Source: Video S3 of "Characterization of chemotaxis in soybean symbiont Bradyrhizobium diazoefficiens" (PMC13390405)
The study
The authors delete the three predicted cheA genes (chemotaxis histidine kinases), singly and in combination, in the soil bacterium B. diazoefficiens USDA110, which has two flagellar systems (one subpolar flagellum and several lateral flagella), and test chemotaxis and motility.

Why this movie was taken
It is one of five matching movies, one per genotype, for single-cell tracking in liquid; this one is the ΔcheA2 single deletion mutant. Cells are stained with SYTO9, a nucleic acid dye (green), and imaged live by confocal fluorescence microscopy (Airyscan Fast mode, 40x, 30°C) between slide and coverslip, with no attractant gradient described. The legend says motility medium; the methods say saline. Single panel. Acquisition about 17 frames per second; the methods describe 30 s videos, but the printed clock runs 00:00 to 00:59 (units not labelled, probably min:s), so real timing is uncertain. The printed scale bar is 20 µm, although the legend says 5 µm.

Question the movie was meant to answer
How do individual cells lacking cheA2 behave in liquid, and how does any movement compare with wild type?

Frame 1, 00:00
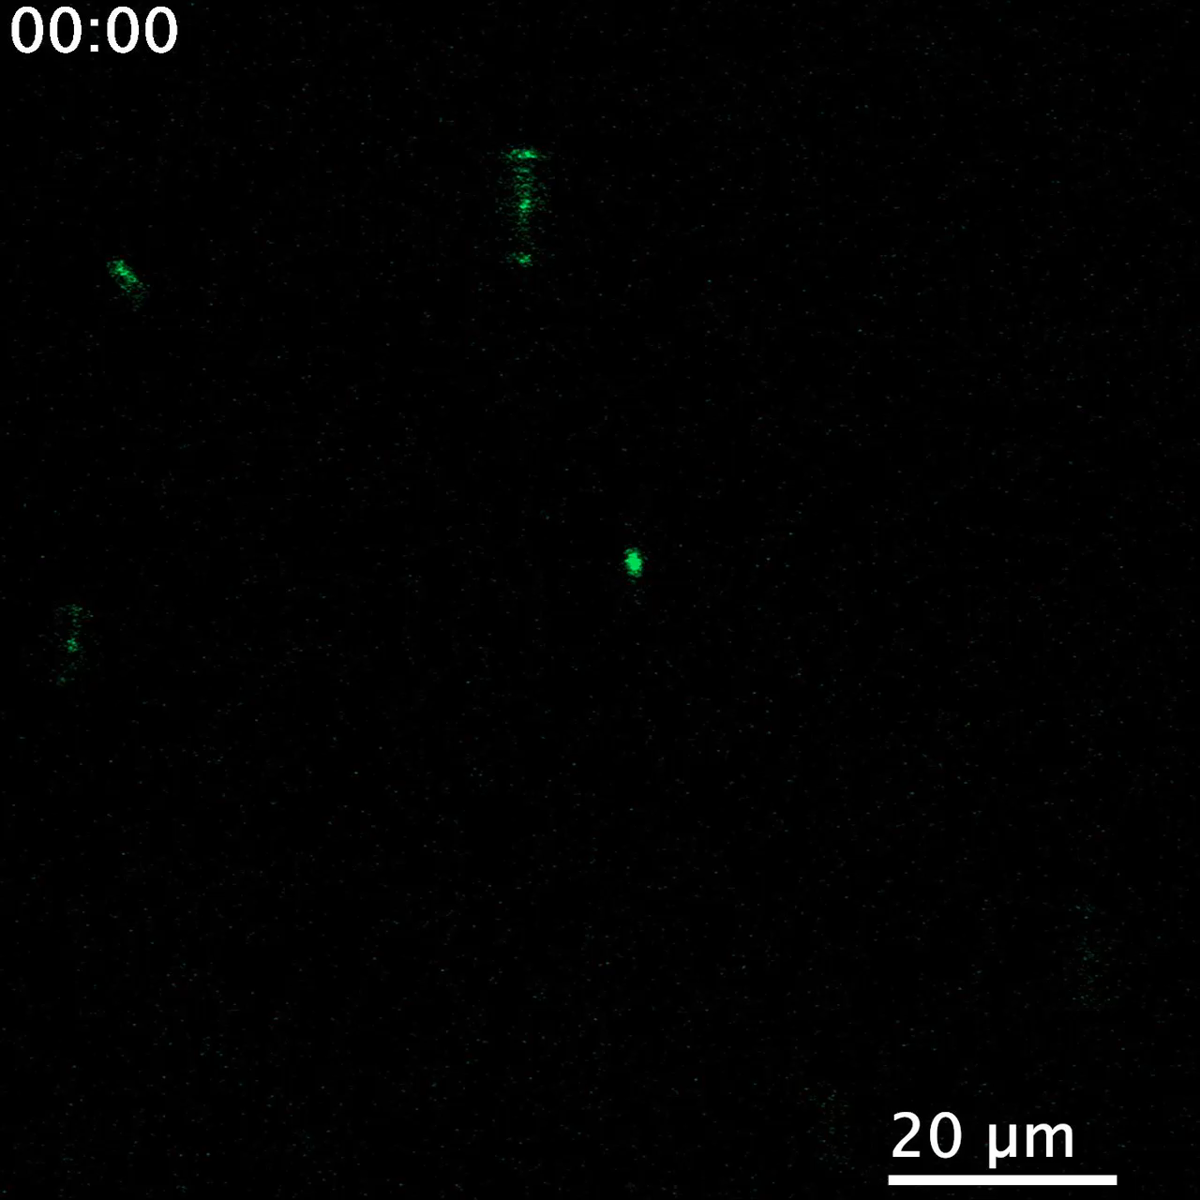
Each cell here is a soil rod with two propulsion systems: one subpolar flagellum and several lateral flagella, whose rotary motors are driven by ion flow across the membrane. In well-studied bacteria, chemoreceptors control CheA, which autophosphorylates and passes the phosphate to CheY; CheY-P then acts on the motor to change its direction or speed. CheA therefore steers rather than powers: an *E. coli* cheA mutant still swims, but smoothly, almost without tumbles. B. diazoefficiens has three predicted cheA genes, so losing cheA2 could impair turning, speed or one flagellar system, or be covered by CheA1 or CheA3. With no gradient described, the movie probes swimming itself rather than chemotaxis.

SYTO9 marks nucleic acid, so cell bodies show and flagella do not. The suspension is sparse: one compact, bright cell lies near the focal plane, and a few fainter, more diffuse ones are probably at other depths. One signal stretches about 10 µm, several times the usual length of this rod, in separate bands. It may be a cell displaced during the scan or blurred out of focus, so I would not read it as a filamentous cell. A single frame cannot show whether any cell is swimming, drifting or stuck.

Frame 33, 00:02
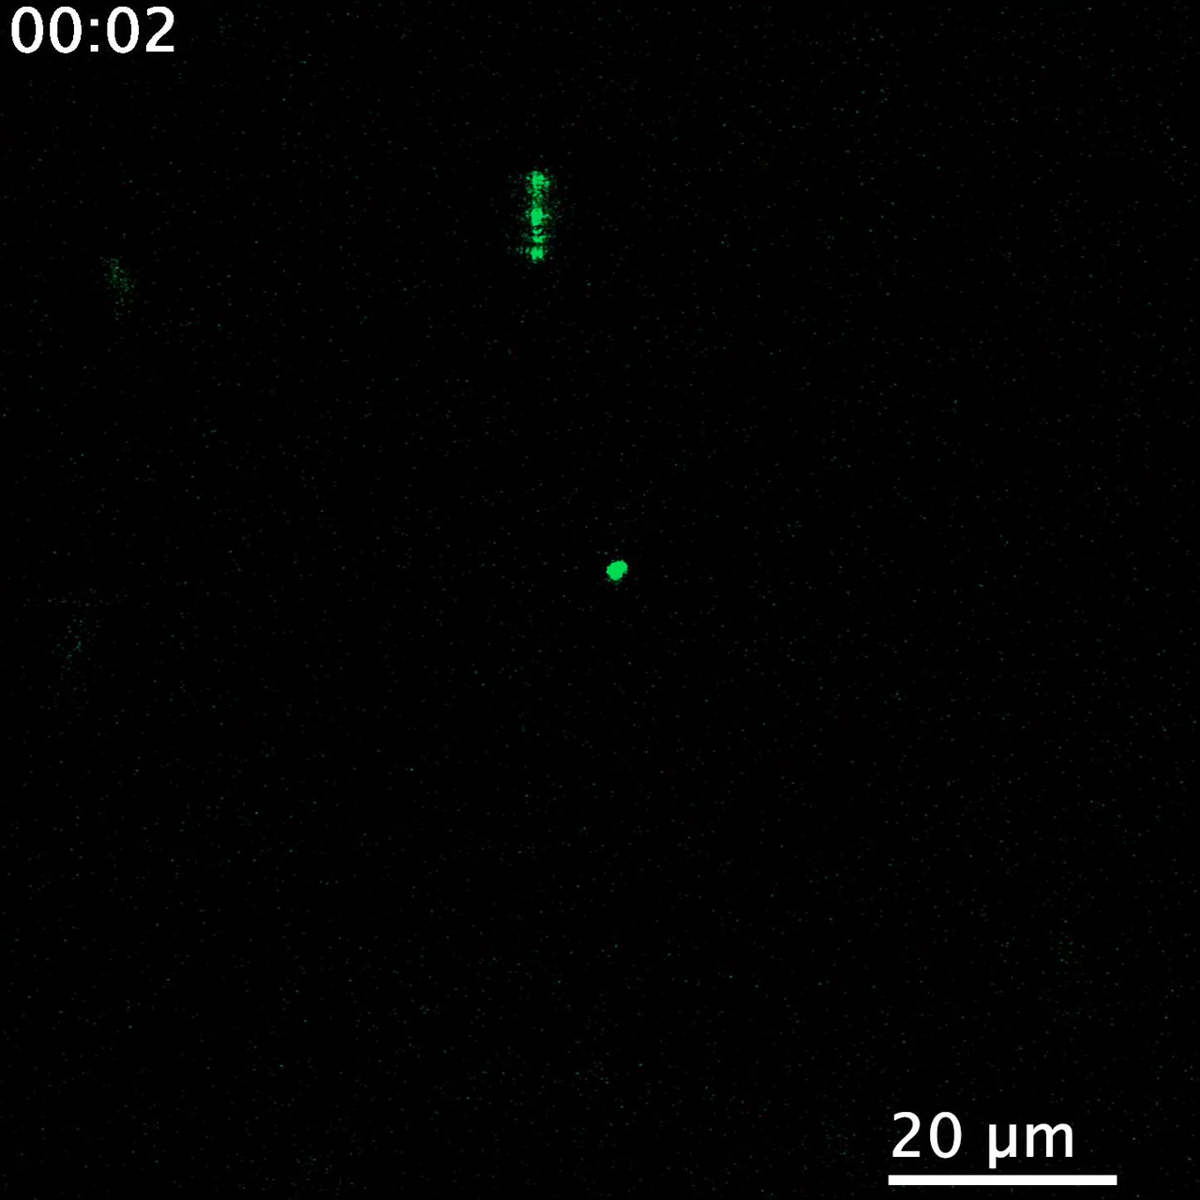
None of the cells in view swims over this interval; the near-focus cell moves the way a small rod does when water molecules buffet it. It ends only about 1.5 µm from where it started, and its long axis swings from side to side, with no sustained run. Brownian motion alone would move a micron-sized rod about that far in 2 s, if the clock reads in seconds, whereas flagellated swimmers typically cover tens of microns. Its flagella could be absent, stopped, or turning too weakly to propel it. A few cells cannot tie this to cheA2 loss, since wild-type populations can also contain non-swimmers.

Cells also shift in depth: the banded one brightens and shortens to about 8 µm, while the two faint ones dim, probably through diffusion, sinking or slight flow. Because its bands persist and contract as it brightens, defocus now explains that elongated shape better than displacement during the scan.

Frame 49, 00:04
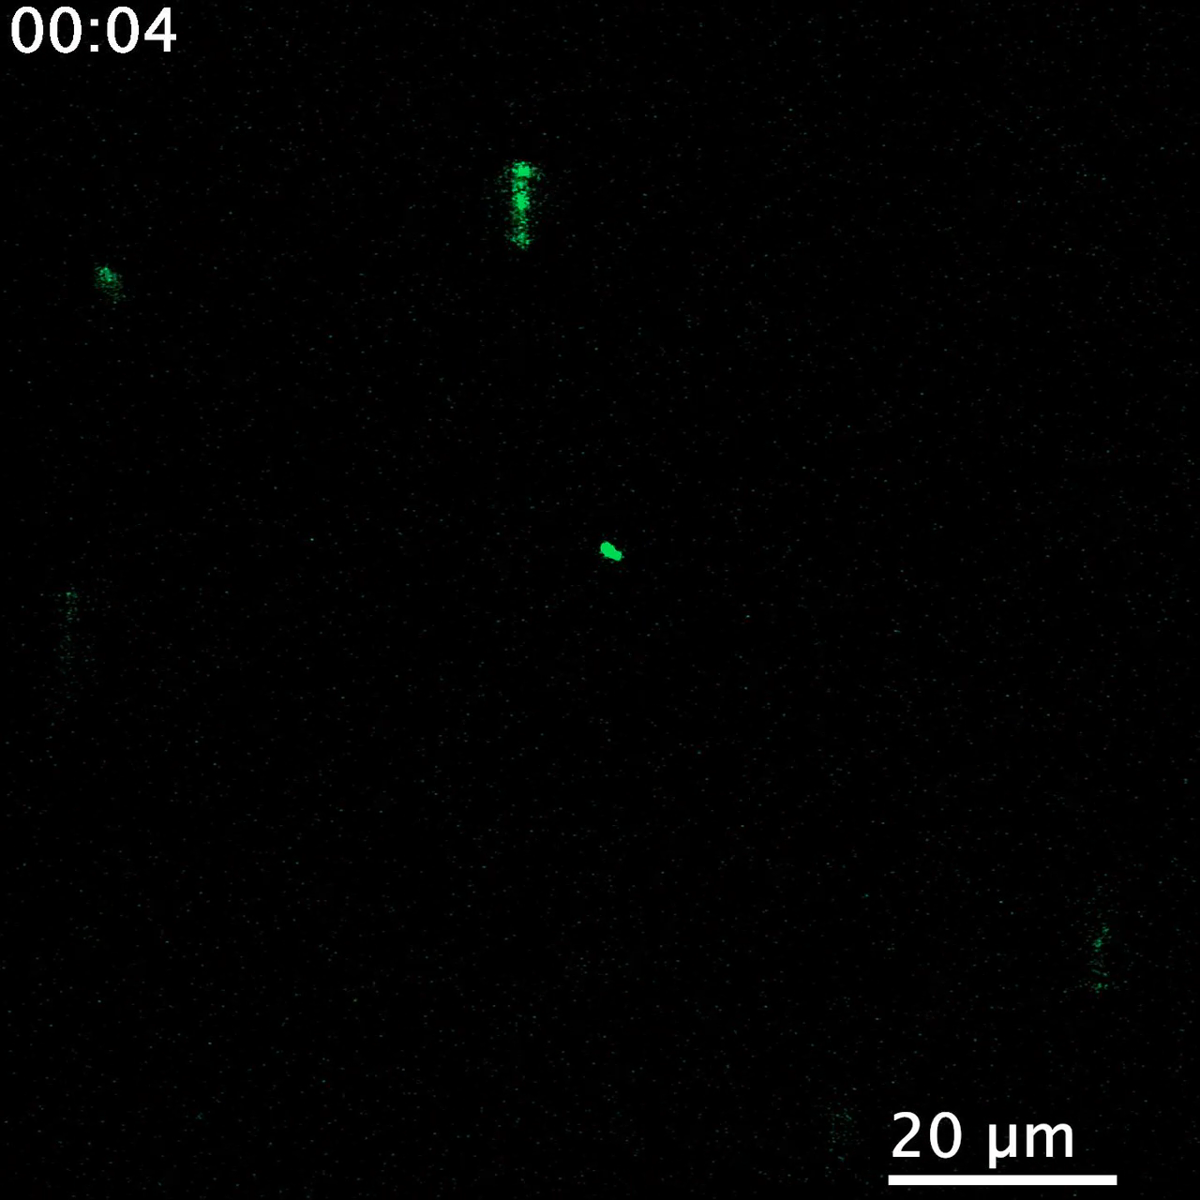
The cells still behave as passive rods, jostled by the liquid, with no sign of flagellar propulsion. The near-focus cell first edges one way, then doubles back, ending about 1.7 µm away. Its long axis swings through tens of degrees, while its path does not consistently follow that axis, as it would in a run. The banded cell also shifts about 1.7 µm. The cells' displacements differ in direction, so uniform flow alone cannot explain them, though weak drift may contribute.

Movement in depth is also reversible. The banded cell shortens to about 5.5 µm, then lengthens to 7.6 µm, too fast for growth; out-of-focus cells stretch along one shared axis, which supports an optical origin. One previously dim cell brightens and new faint ones appear, so steady sinking alone is unlikely. Stopped, absent or weakly driven flagella would look alike here, and wild type is needed to assign this to cheA2.

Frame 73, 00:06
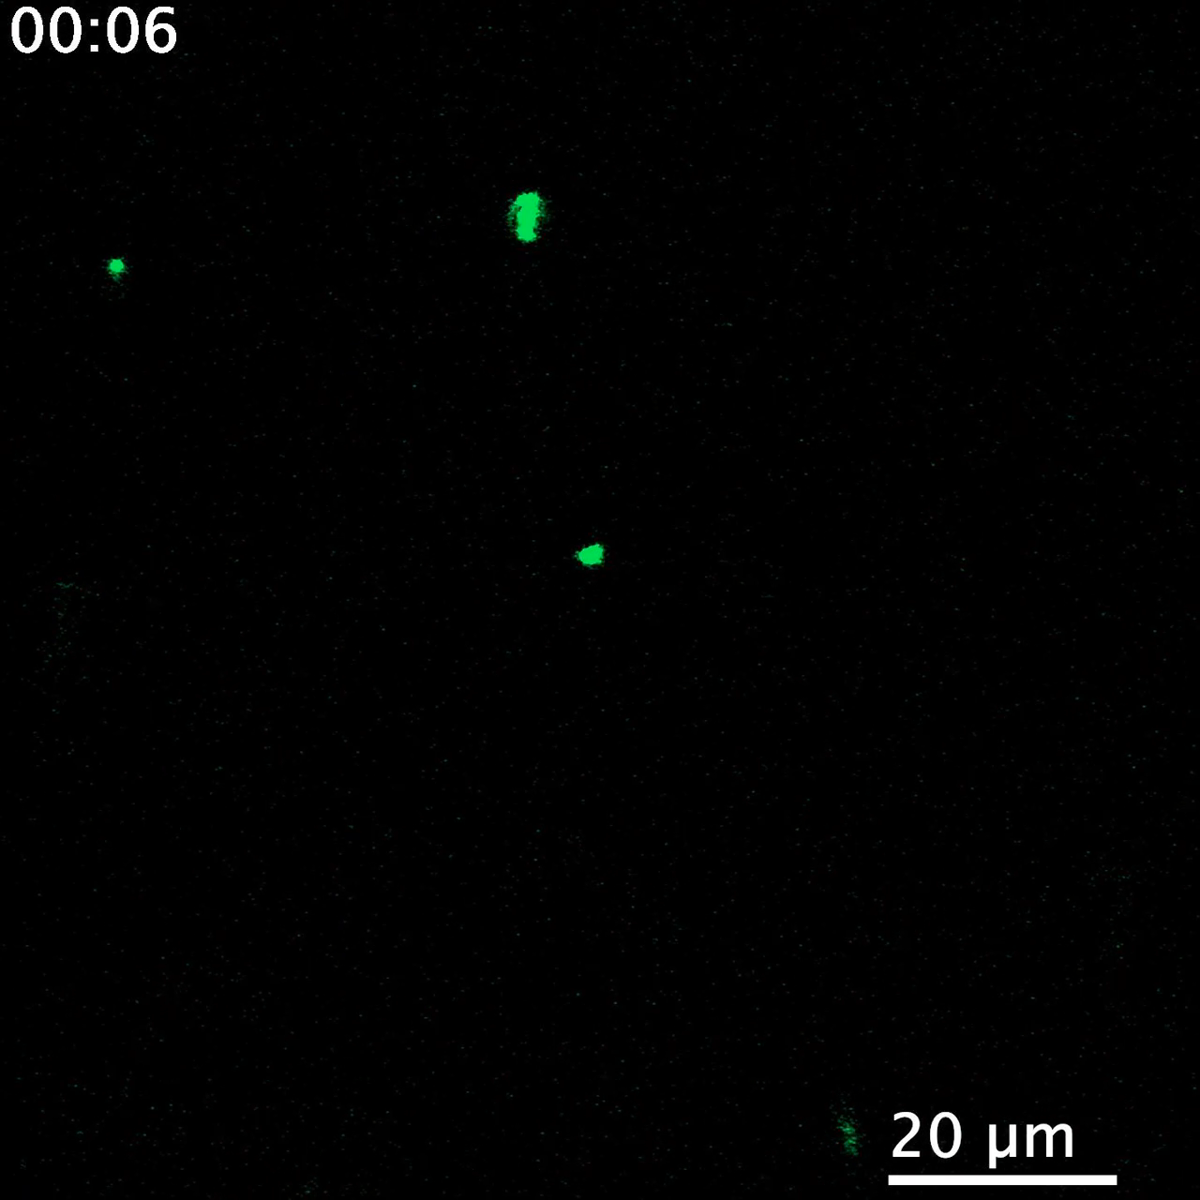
A swimmer now passes among the passive cells. At about 00:05 a bright cell slips in at the edge of the field nearest the banded cell, keeps one nearly straight course for roughly 10 µm in under a second, then stretches and dims as it leaves the focal plane. Its even steps give about 12 µm/s, several times farther than Brownian motion would carry it in that time, while its neighbours stay put, so flow cannot explain it. Losing CheA2 therefore leaves at least some motors working, as expected if CheA steers rather than powers. Wild-type cells average about 29 µm/s on smooth runs and cells with only lateral flagella about 17 µm/s (PMC4823718), so this one looks slow, although any travel in depth goes uncounted.

The other cells still diffuse. The near-focus rod briefly foreshortens to a dot, probably turning end-on, then ends about 1.8 µm away. The banded cell shortens to 4.4 µm as it brightens, and its dim neighbour sharpens to a compact spot, further supporting defocus over filamentation.

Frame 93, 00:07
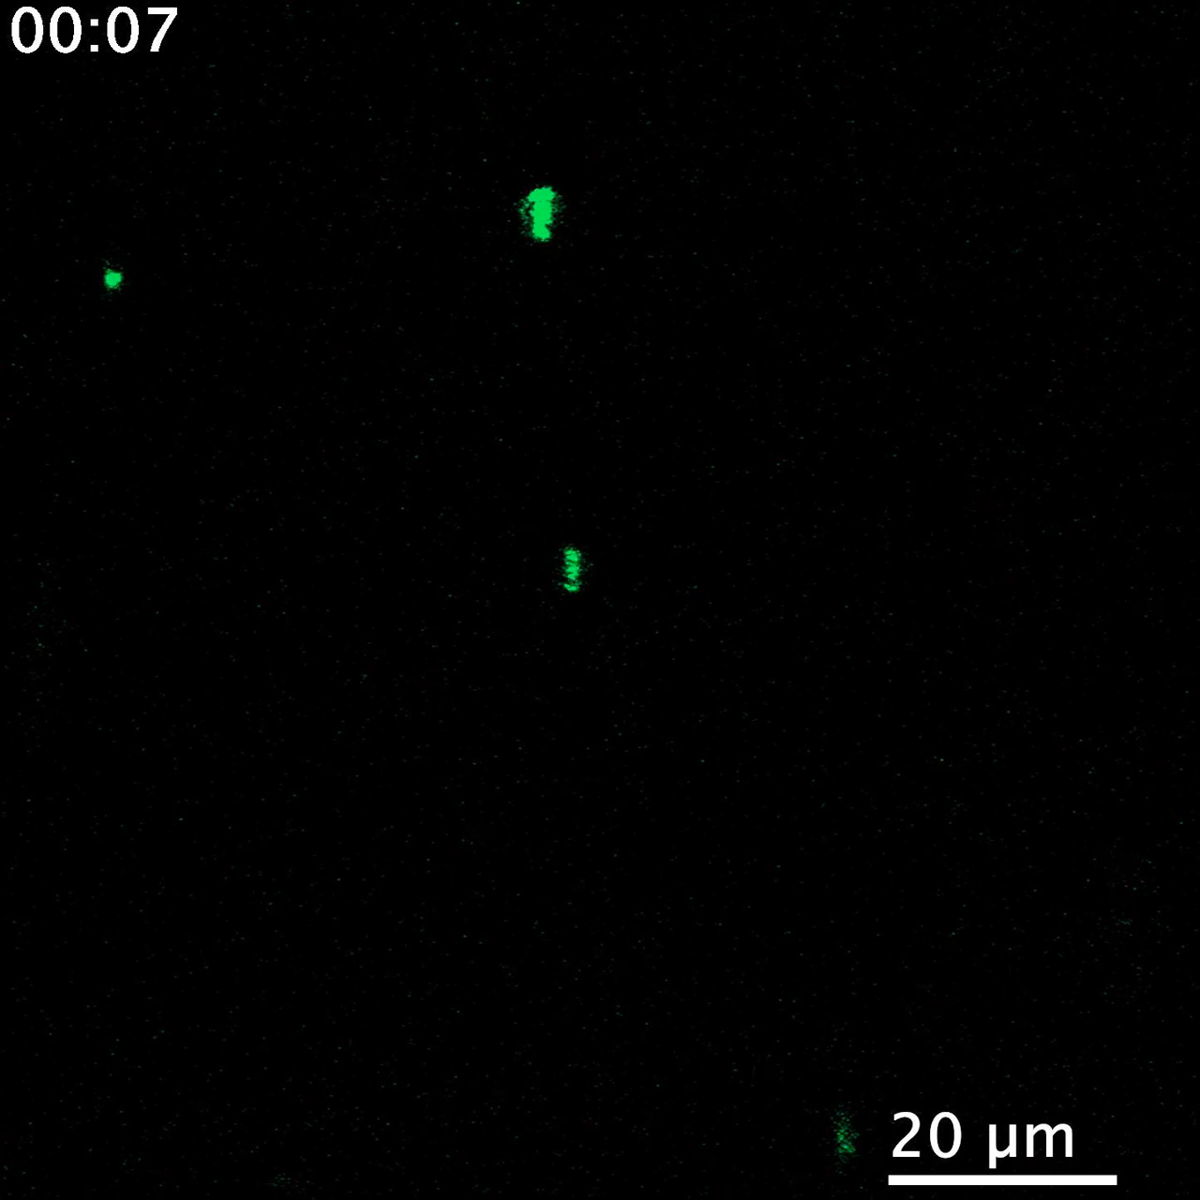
The cells in view are still diffusing rather than swimming, and no second fast cell follows the swimmer that just passed. The near-focus rod creeps about 2 µm, fairly steadily one way, but that is only slightly farther than Brownian motion predicts for a second or so and roughly a tenth of a typical flagellar run. It alternates between oblique and nearly round outlines, as thermal rotation of a short rod would produce, so its path does not follow a fixed body axis. The banded cell shifts about 1.2 µm nearly the opposite way, its compact neighbour about 1 µm in another direction, and the faint cell barely moves, which argues against shared flow.

At the end, the near-focus rod dims and stretches to about 4 µm in separate bands within roughly a quarter of a second. An ordinary-sized cell has now taken on the banded look, probably by leaving the focal plane, which strengthens the case against filamentation. Whether its flagella are absent, stopped or weak remains open.

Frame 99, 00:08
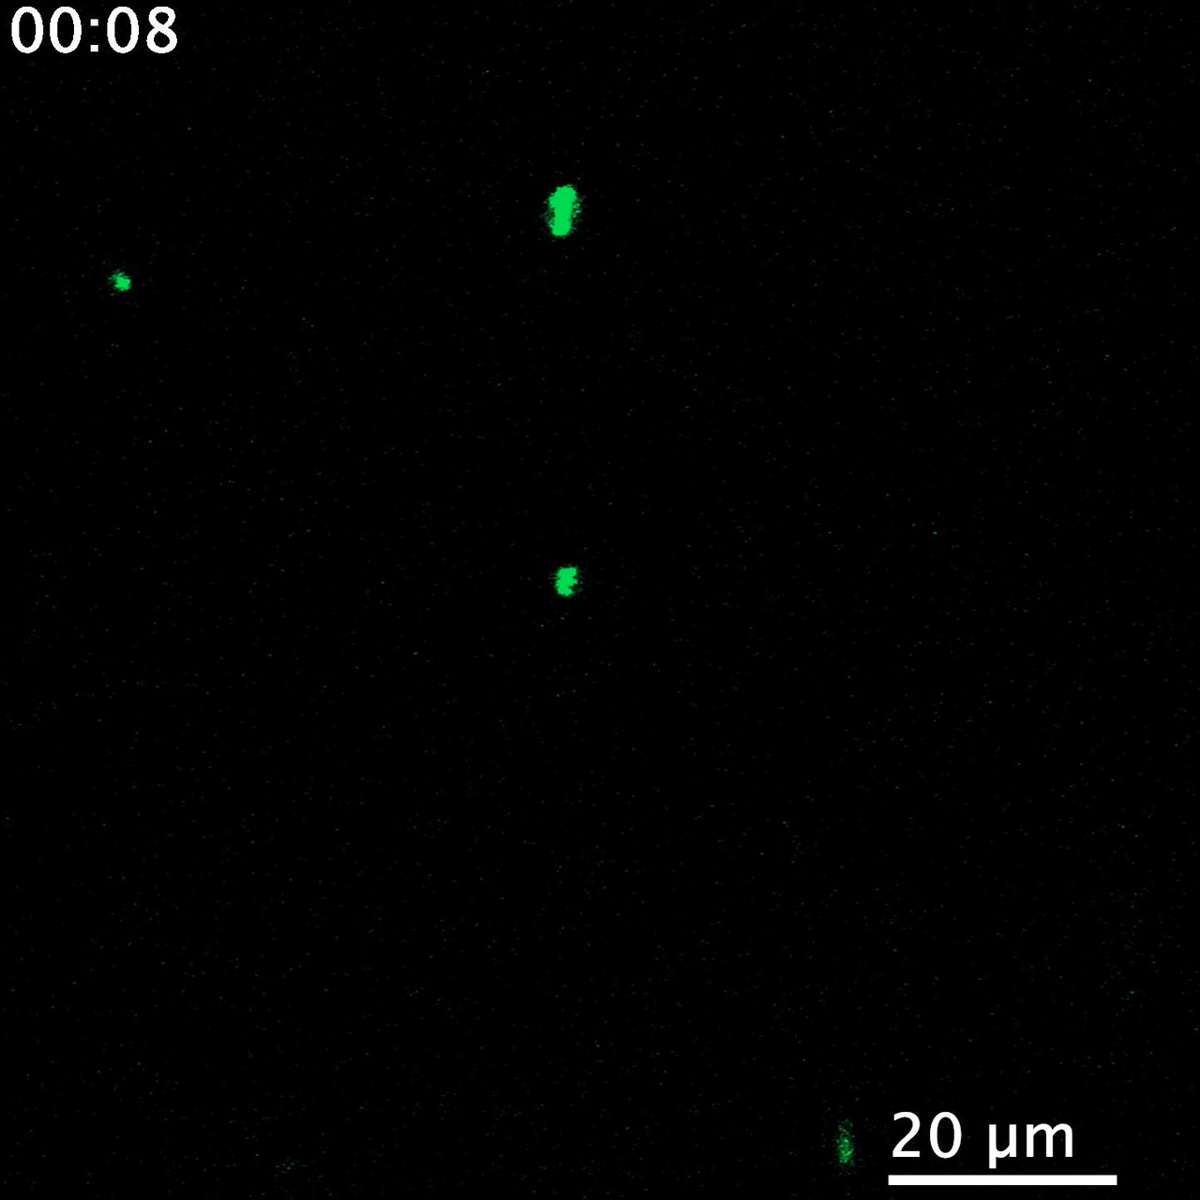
The near-focus rod returns to the focal plane, settling the banding question for this cell: its dim, 4 µm banded outline brightens and contracts to about 2.4 µm within roughly a quarter of a second, with the bands merging as they draw together. No bacterium shortens its wall that fast, so the stretch was defocus. The originally banded cell, still about 4.4 µm, is probably an ordinary rod at another depth.

That same cell makes the fastest move yet among those that stay in view, about 1.8 µm, mostly in the last two steps. Brownian motion would typically carry a micron-sized rod around 0.6 µm in that time, so a weak flagellar push is possible. Slight flow or a defocus-shifted image could also contribute: its compact neighbour drifts about 0.8 µm the same way, yet the near-focus rod first moves oppositely, then partly back. Such a short path does not establish a run, and the others still look passive.

